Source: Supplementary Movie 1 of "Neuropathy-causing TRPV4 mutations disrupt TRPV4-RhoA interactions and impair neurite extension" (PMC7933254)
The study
The authors examine how the calcium-permeable cation channel TRPV4, and disease-causing mutants of it, relate to the small GTPase RhoA and to cell shape, in cultured cells and flies.

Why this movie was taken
To follow RhoA activity in live cells when the TRPV4 channel is stimulated. The cells are T-Rex-TRPV4 WT cells (HEK293-derived, tetracycline-induced to express wild-type TRPV4-FLAG), transfected with the FRET sensor RhoA2G (mTFP-mVenus), which gives higher FRET when RhoA is in its active, GTP-bound state. Cells were kept in the TRPV4 antagonist HC067, which was removed before the TRPV4 agonist GSK101 (100 nM) was added at time 0. Left: normalized FRET (NFRET, FRET signal divided by donor intensity) in false colour; no colour key is printed, but warmer colours presumably mean higher NFRET. Right: mVenus fluorescence in grey, showing where the biosensor is. Confocal, 63x oil objective, one image every 5 s for 7 min; printed clock 00:00 to 07:00 (min:s). No scale bar in the movie.

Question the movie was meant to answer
Does the RhoA biosensor signal change after the agonist is added to cells expressing wild-type TRPV4, and if so when and where in the cell?

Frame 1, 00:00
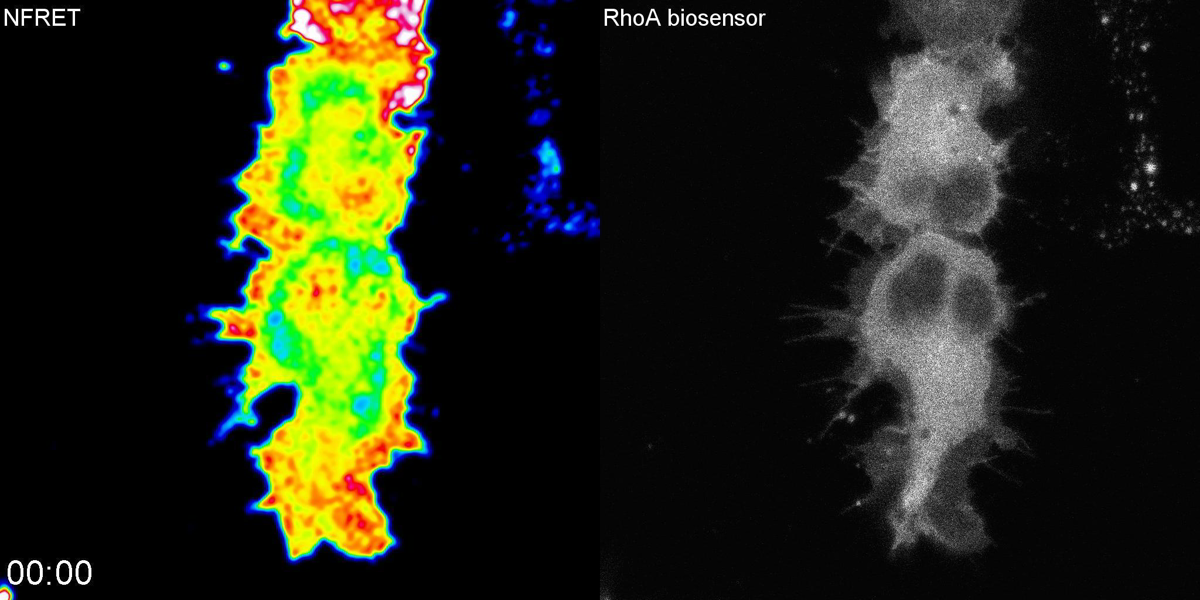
These HEK293-derived cells carry induced wild-type TRPV4, a plasma-membrane channel that admits calcium (and sodium) when opened. RhoA works as a switch: GEFs load it with GTP, GAPs return it to GDP, and GDIs hold the inactive form in the cytosol. In other cells, active RhoA drives actomyosin contraction through ROCK and actin assembly through formins. The experiment asks whether GSK101, by opening TRPV4, shifts this balance. Calcium-sensitive GEFs could link the two, or RhoA regulation could be tied more directly to the channel.

At agonist addition, just after antagonist removal, the cells are spread and attached in a short chain, with thin lamellae and many fine protrusions, either filopodia or retraction fibres. The biosensor fills the cytoplasm and is sparser in round compartments, probably nuclei. NFRET is intermediate across most of the cell bodies, lower in patches flanking the probable nuclear regions, and higher in the thin margins and the basal end of the chain. Basal RhoA activity is therefore probably already higher at the periphery, where RhoA meets membrane-bound GEFs, although ratios in thin, dim regions are noisy, especially in the faint cell at the chain's other end. This pattern is the baseline; one frame cannot show a response.

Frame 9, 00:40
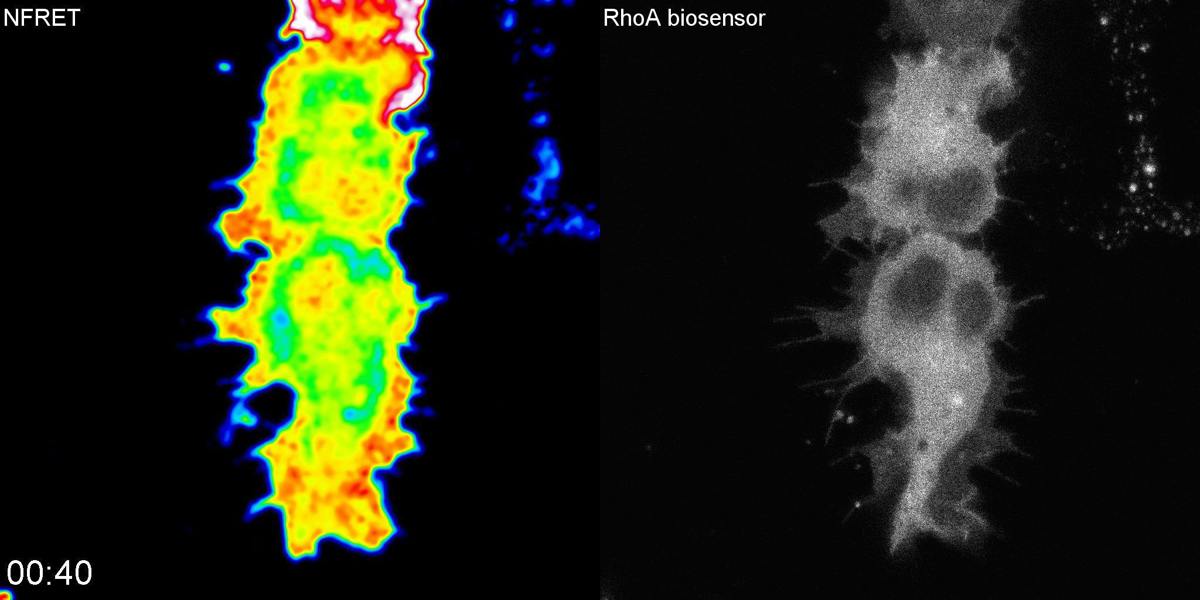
RhoA activity has not clearly risen in the first 40 s of agonist exposure. NFRET stays intermediate in the cell bodies, low around the probable nuclei and higher in the margins. The persistence of this map makes a real baseline difference, or at least a stable thickness effect, more likely than noise. The small hottest speckles fade within 15 s, but as the whole ratio image becomes smoother, this is not good evidence that RhoA is switching off.

The cell edges are already moving. In the basal lamella, a rounded lobe turns into a folded, ruffle-like edge, and the upper cell's side lamella reshapes and separates more clearly from its neighbour. This is local actin remodelling, which could be spontaneous or an early response to calcium entry. A compact biosensor-rich spot also appears in the lower cell's cytoplasm by 00:15 and persists, perhaps a vesicle or membrane fold.

TRPV4 may be opening, but calcium is not imaged; agonist mixing or residual antagonist could delay it.

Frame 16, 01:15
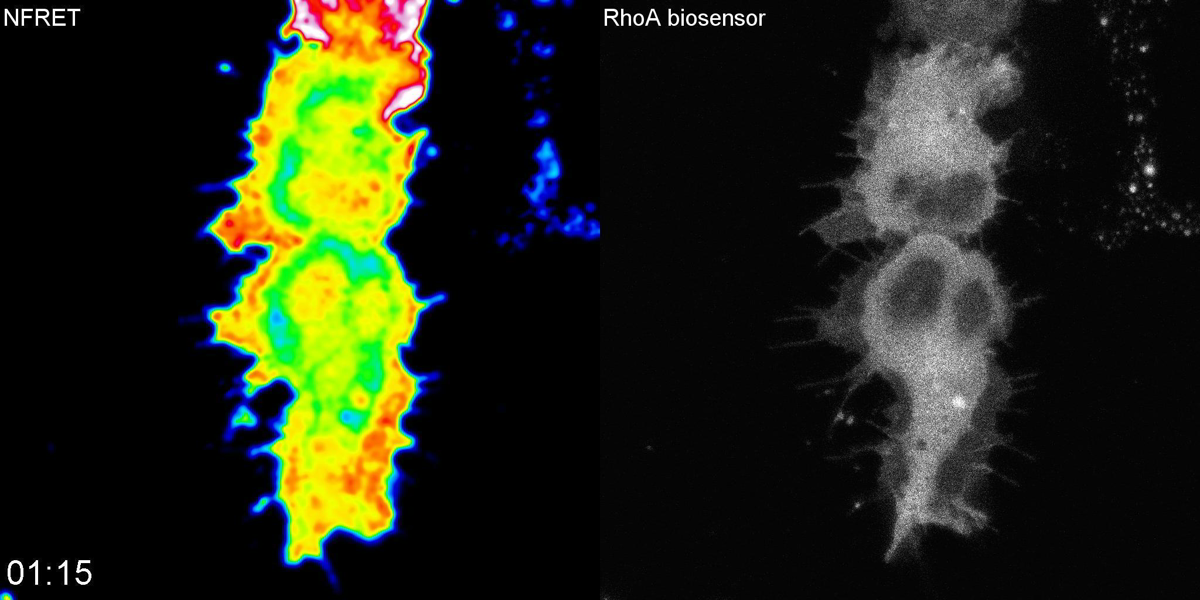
RhoA activity still shows no cell-wide rise 75 s after agonist addition. The cell bodies keep their intermediate NFRET and the low patches around the probable nuclei persist, so any TRPV4-driven GTP loading is absent, too small to see or confined to the edge.

The cell edges keep remodelling, in opposite directions on the two sides of the lower cell. Along one basal flank the thin lamella fills in between its protrusions into a more continuous sheet, and the folded basal edge opens into a frayed margin. On the opposite basal flank, a thin sheet present at the start has drawn back steadily toward the cell body. The upper cell's side lamella reaches slightly further out. High NFRET becomes a more continuous band along the filling flank. RhoA may be active in that margin, as reported in other migrating cells, but the band could simply mark thin cytoplasm.

Gain on one side roughly offsets loss on the other, so the lower cell's spread area barely changes. Such exchange is ordinary edge turnover and argues against strong, cell-wide RhoA–ROCK contraction so far. The compact biosensor spot persists, with NFRET higher than the low-ratio cytoplasm around it; its identity remains unclear.

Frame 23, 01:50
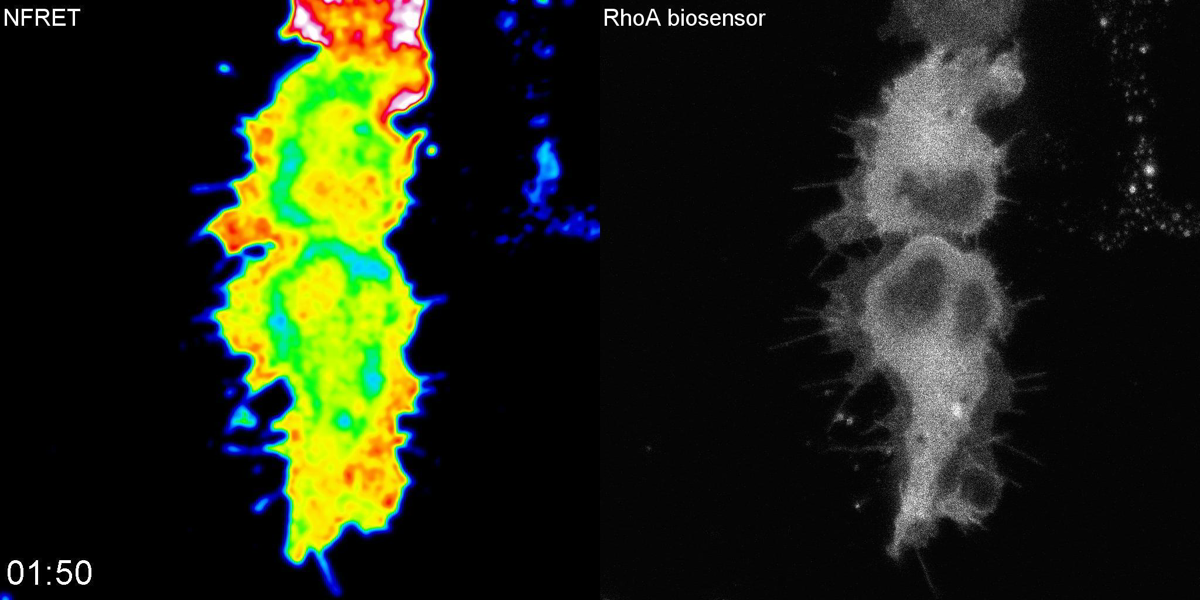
RhoA activity does not rise across the cells at 110 s; it begins to ease. The low-NFRET zones around the probable nuclei widen, by about a third in the upper cell and less in the lower one, and the high band in the lower cell's basal flank breaks up and weakens. The earlier continuous band was therefore not the start of a sustained rise.

The actin-driven edge is more active than the sensor. In that same flank, the basal folds curl into a closed, biosensor-rich ring around a dimmer centre, and the margin bulges outward beside it. This is probably a circular ruffle or macropinocytic cup, structures usually built by Rac- and Arp2/3-driven actin assembly, though it could be a fold over a thin area. NFRET is fairly high there, but no higher than in the lamella before the ring formed. The lamella beside the probable nuclei broadens and becomes ribbed, while the sheet on the basal flank opposite the ring has almost completely withdrawn, leaving fine strands that are probably retraction fibres.

The lower cell thus trades one margin for another, with no rounding. Whether TRPV4-driven calcium entry promotes the ruffling cannot be told without an untreated control.

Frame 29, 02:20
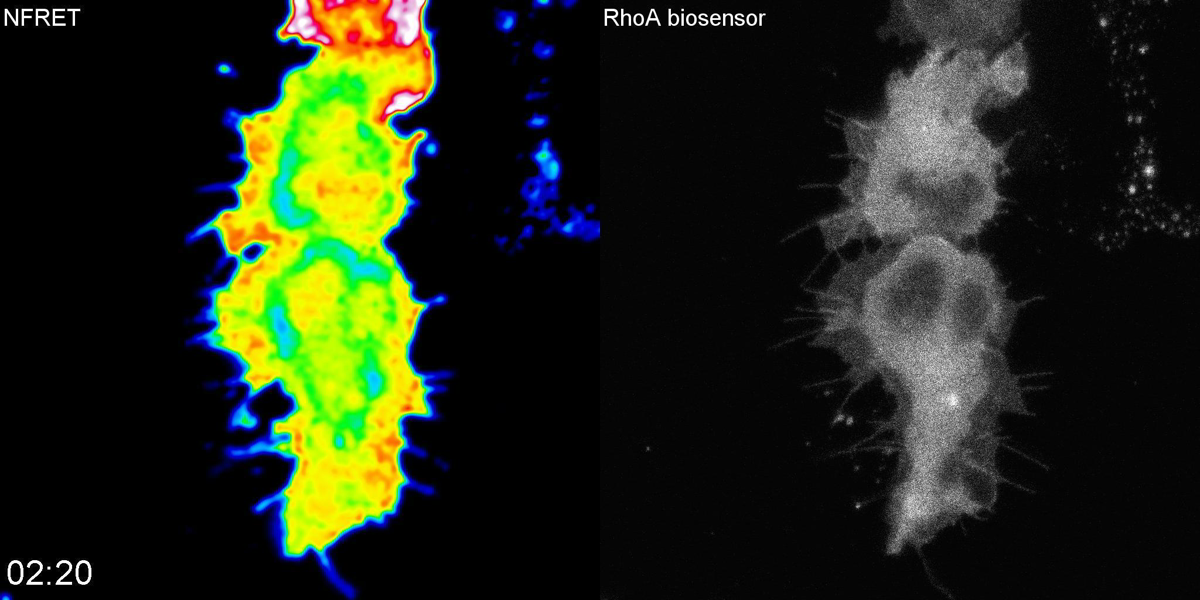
RhoA activity still shows no agonist-driven rise at 140 s; it continues to ease. NFRET falls gradually in the lower cell's basal flank and in the upper cell's side lamella, while the low patches around the probable nuclei persist. This could be a loss of RhoA-GTP as these margins reorganise, or changing thickness. Acceptor bleaching explains it less well, because each cell's total mVenus signal holds steady.

The basal ruffle is resolving. Its ring loosens and flattens into a thin sheet with a biosensor-rich border, as the outward bulge draws in slightly and the notch beside it fills to a straighter edge. No internalised vesicle is seen, so a transient ruffle now seems likelier than a completed macropinocytic cup.

The upper cell's side lamella also narrows, leaving fine strands toward the cell body. Fine processes become more prominent along the lower cell's flanks; they may be growing filopodia or retraction fibres. Protrusion is thus giving way to mild withdrawal in places, without whole-cell contraction.

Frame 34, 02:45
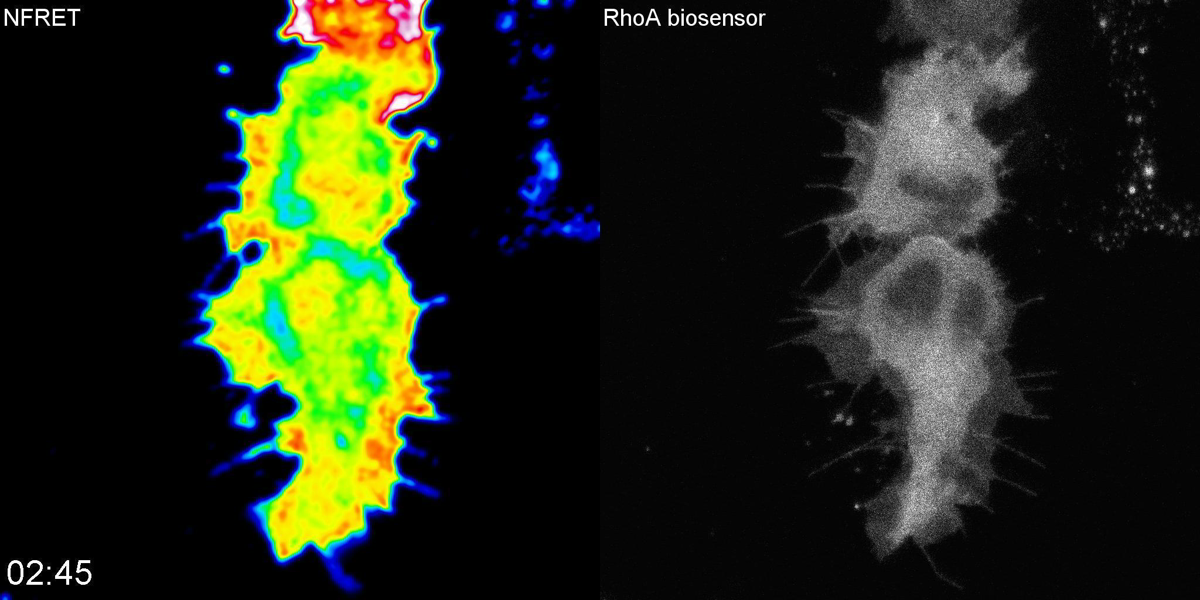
The lower cell is protruding again, while RhoA activity changes only locally. From its basal tip, a thin sheet grows steadily outward on the side away from the earlier ruffle, and the lamella beside the probable nuclei broadens around its fine processes. The withdrawal noted at 02:20 was therefore local and not the start of retraction. The new basal sheet has only intermediate NFRET, so thinness alone does not guarantee a high ratio. Its growth is probably driven by Rac–Arp2/3 actin assembly without a marked rise in RhoA-GTP.

Along the opposite flank, NFRET recovers modestly over successive frames as patches in the lamella, and the low-ratio patch next to it shrinks. RhoA may be activated there, but the recovery follows the earlier easing, so fluctuation is as plausible as a response to TRPV4.

The compact biosensor spot fades within about 10 s, faster than gradual bleaching would explain. A vesicle or fold probably left the focal plane or dispersed.

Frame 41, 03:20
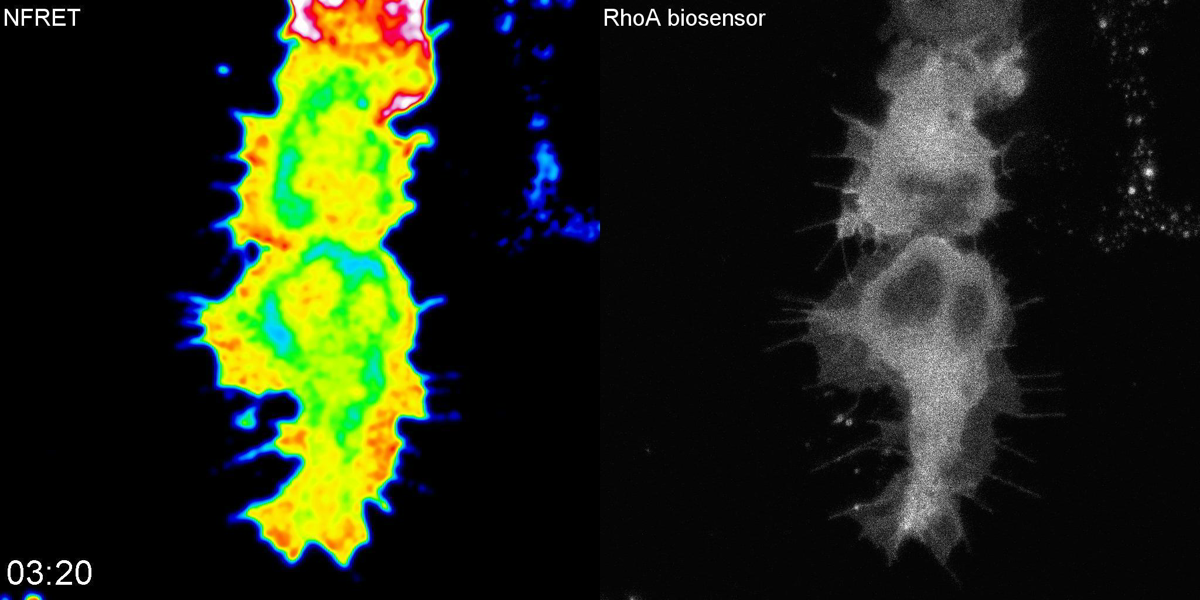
RhoA activity reaches its lowest point and starts to turn upward in the upper cell. Its low-NFRET zones are widest at about 03:00 and then begin to shrink, and by 03:20 its overall NFRET is rising, while the lower cell's body is still at its minimum. The turn accompanies an edge change: beside its neighbour, the upper cell's side lamella draws in and crumples into small biosensor-rich folds, and a narrow high-NFRET strip forms along the border and persists. Local RhoA–ROCK contraction could explain this, but so could folding or overlap of the membranes.

The lower cell keeps building its basal front. The single basal sheet splits into two pointed lobes around a notch by about 02:55, and the second lobe then advances along the fine process already there. NFRET, only intermediate here at 02:45, rises in patches within both lobes and stays raised, so RhoA-GTP may be following protrusion as the sheet matures, although thin cytoplasm could contribute. In the opposite flank, hot patches spread into a band as the adjacent low-ratio zone becomes continuous again, which looks like local redistribution.

At 200 s neither cell rounds up, and no rise is shared by both cells.

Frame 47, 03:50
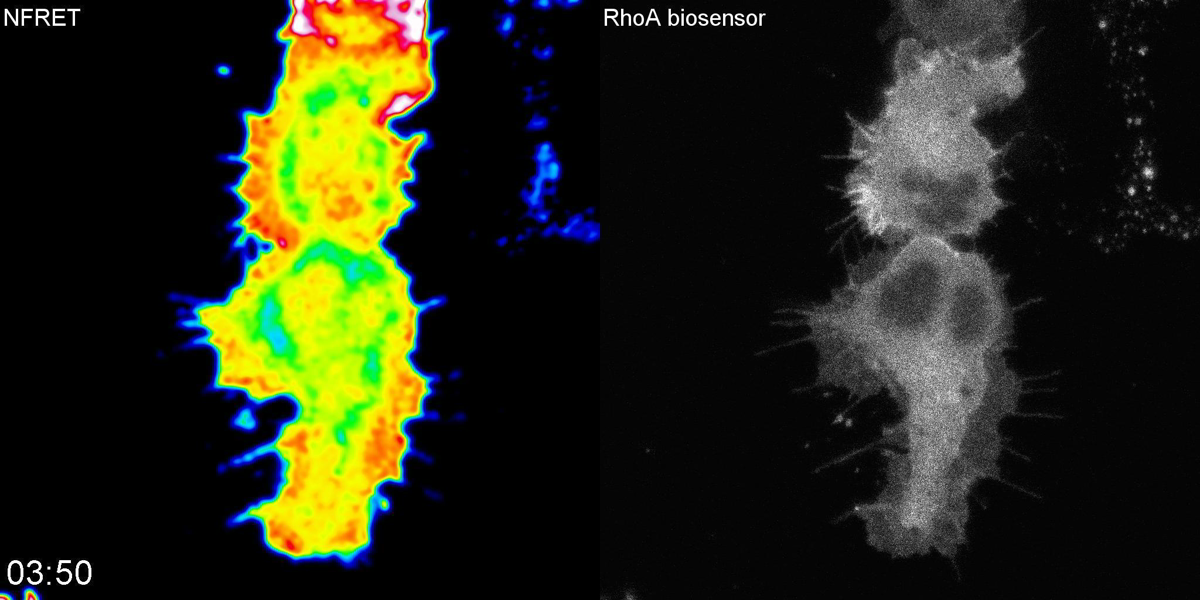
RhoA activity is now rising across the whole upper cell, and the lower cell is starting to follow. The upper cell's NFRET climbs steeply, passing half of its total gain near 03:40, in the cell body as well as the margins. The lower cell, about 20 s behind, has only begun. The low zones around the probable nuclei shrink in both. Cytoplasm of matched mVenus brightness also gains NFRET, so changing thickness alone does not explain it; the faint third cell stays flat, which argues against a drift of the whole field. Net GTP loading of RhoA, plausibly downstream of TRPV4-driven calcium entry, is the likeliest reading, though calcium is not imaged here.

Shape follows the same order. The upper cell's side lamella draws in and crumples into bright, biosensor-rich spikes, and the cell loses about 4% of its spread area, consistent with local RhoA–ROCK contraction. The lower cell, whose RhoA has barely responded, holds its widest spread, filling the notch between its basal lobes and the recess behind them into a broad, blunt front with a hot corner.

The upper cell's cytosolic mVenus dips as its margin brightens, perhaps as RhoA sensor moves from cytosol to membrane. Neither cell rounds up.

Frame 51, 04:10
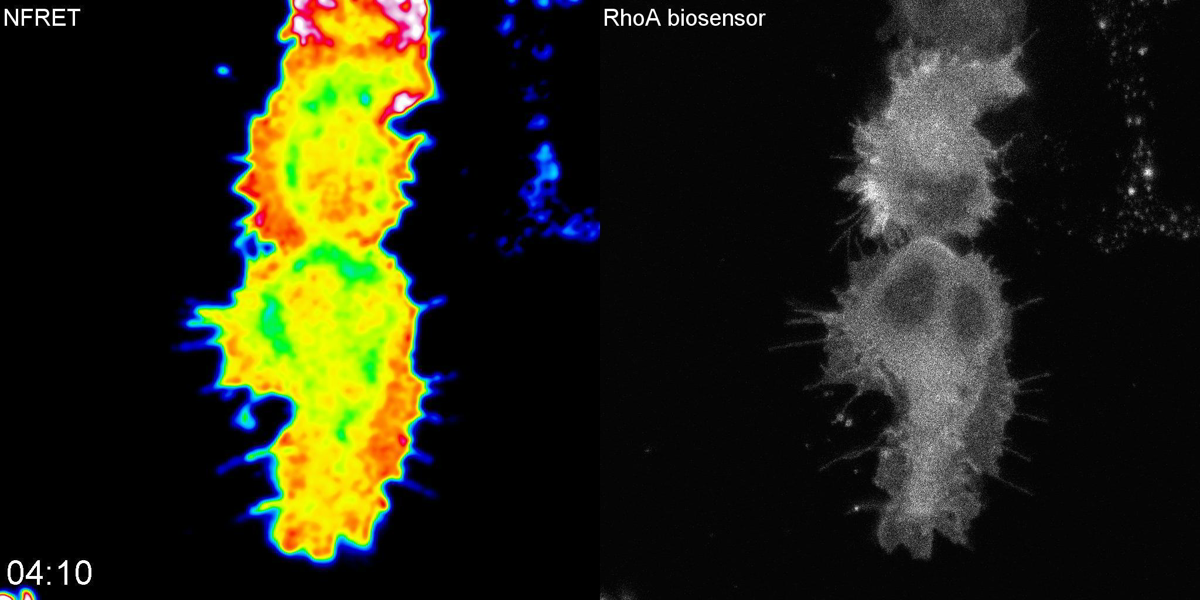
RhoA activity is rising fastest now in the lower cell, which passes half of its total gain near 04:00, while the upper cell approaches its maximum. The lower cell's low-NFRET zones near the probable nuclei lose most of their deepest values within these 20 s, and its high flank band spreads along the margin. Body and margin climb together, so this is a cell-wide change and not only an edge event. The basal front's hot corner weakens, an exception within the general gain.

Both cells now pair higher NFRET with withdrawal. The upper cell's side edge gathers into a compact, biosensor-rich clump, leaving fine strands that are probably retraction fibres; the clump is bright, so thin, dim cytoplasm does not explain its high ratio. The lower cell stops spreading and begins to shrink: its side lamella draws back around its processes, and its blunt basal front narrows on one side and becomes notched. Each cell's retraction thus accompanies its own RhoA rise, as ROCK-driven contraction would predict, though myosin is not imaged.

In the lower cell the cytoplasm loses biosensor while the thin flank gains it. Active RhoA leaving its cytosolic GDI-bound pool for membrane could do this, but so could flow of cytoplasm outward. Neither cell rounds up.

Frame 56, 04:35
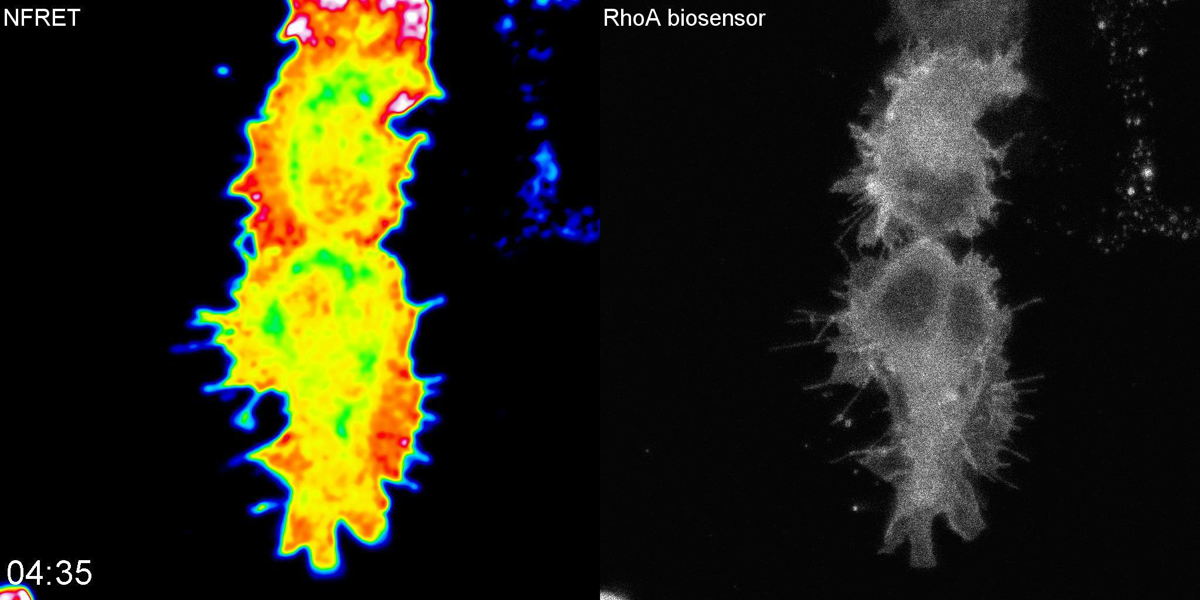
RhoA activity is completing its rise and approaching a plateau in both cells. The upper cell is almost level, while the lower cell gains its last part: the low zones beside its probable nuclei nearly fill, and its flank band widens and becomes more uniform. The body has gained at least as much as the margin, so RhoA loading has spread through the cell, although the highest absolute NFRET remains at the edge. The dim compartments that are probably nuclei change far less than the cytoplasm beside them, and the faint third cell does not rise, so a shift of the whole image is unlikely. GEF-driven GTP loading downstream of TRPV4 fits, without being proved here.

In the upper cell's side lamella, NFRET climbs even as the biosensor-rich clump dims and loosens, while in the lower cell's flank both rise together. The ratio therefore does not simply track local biosensor brightness.

The lower cell keeps shrinking, to about 4% below its spread at 03:50. Its blunt basal front is carved into narrow lobes as the notches deepen, though the middle lobe still extends slightly. On the flank opposite the band, the margin draws into a point along a fine process, with raised NFRET behind it. Actomyosin pulling between adhesions could produce this shape, though neither is imaged. A compact biosensor spot appears again in the cytoplasm, possibly a vesicle or fold. Neither cell rounds up.

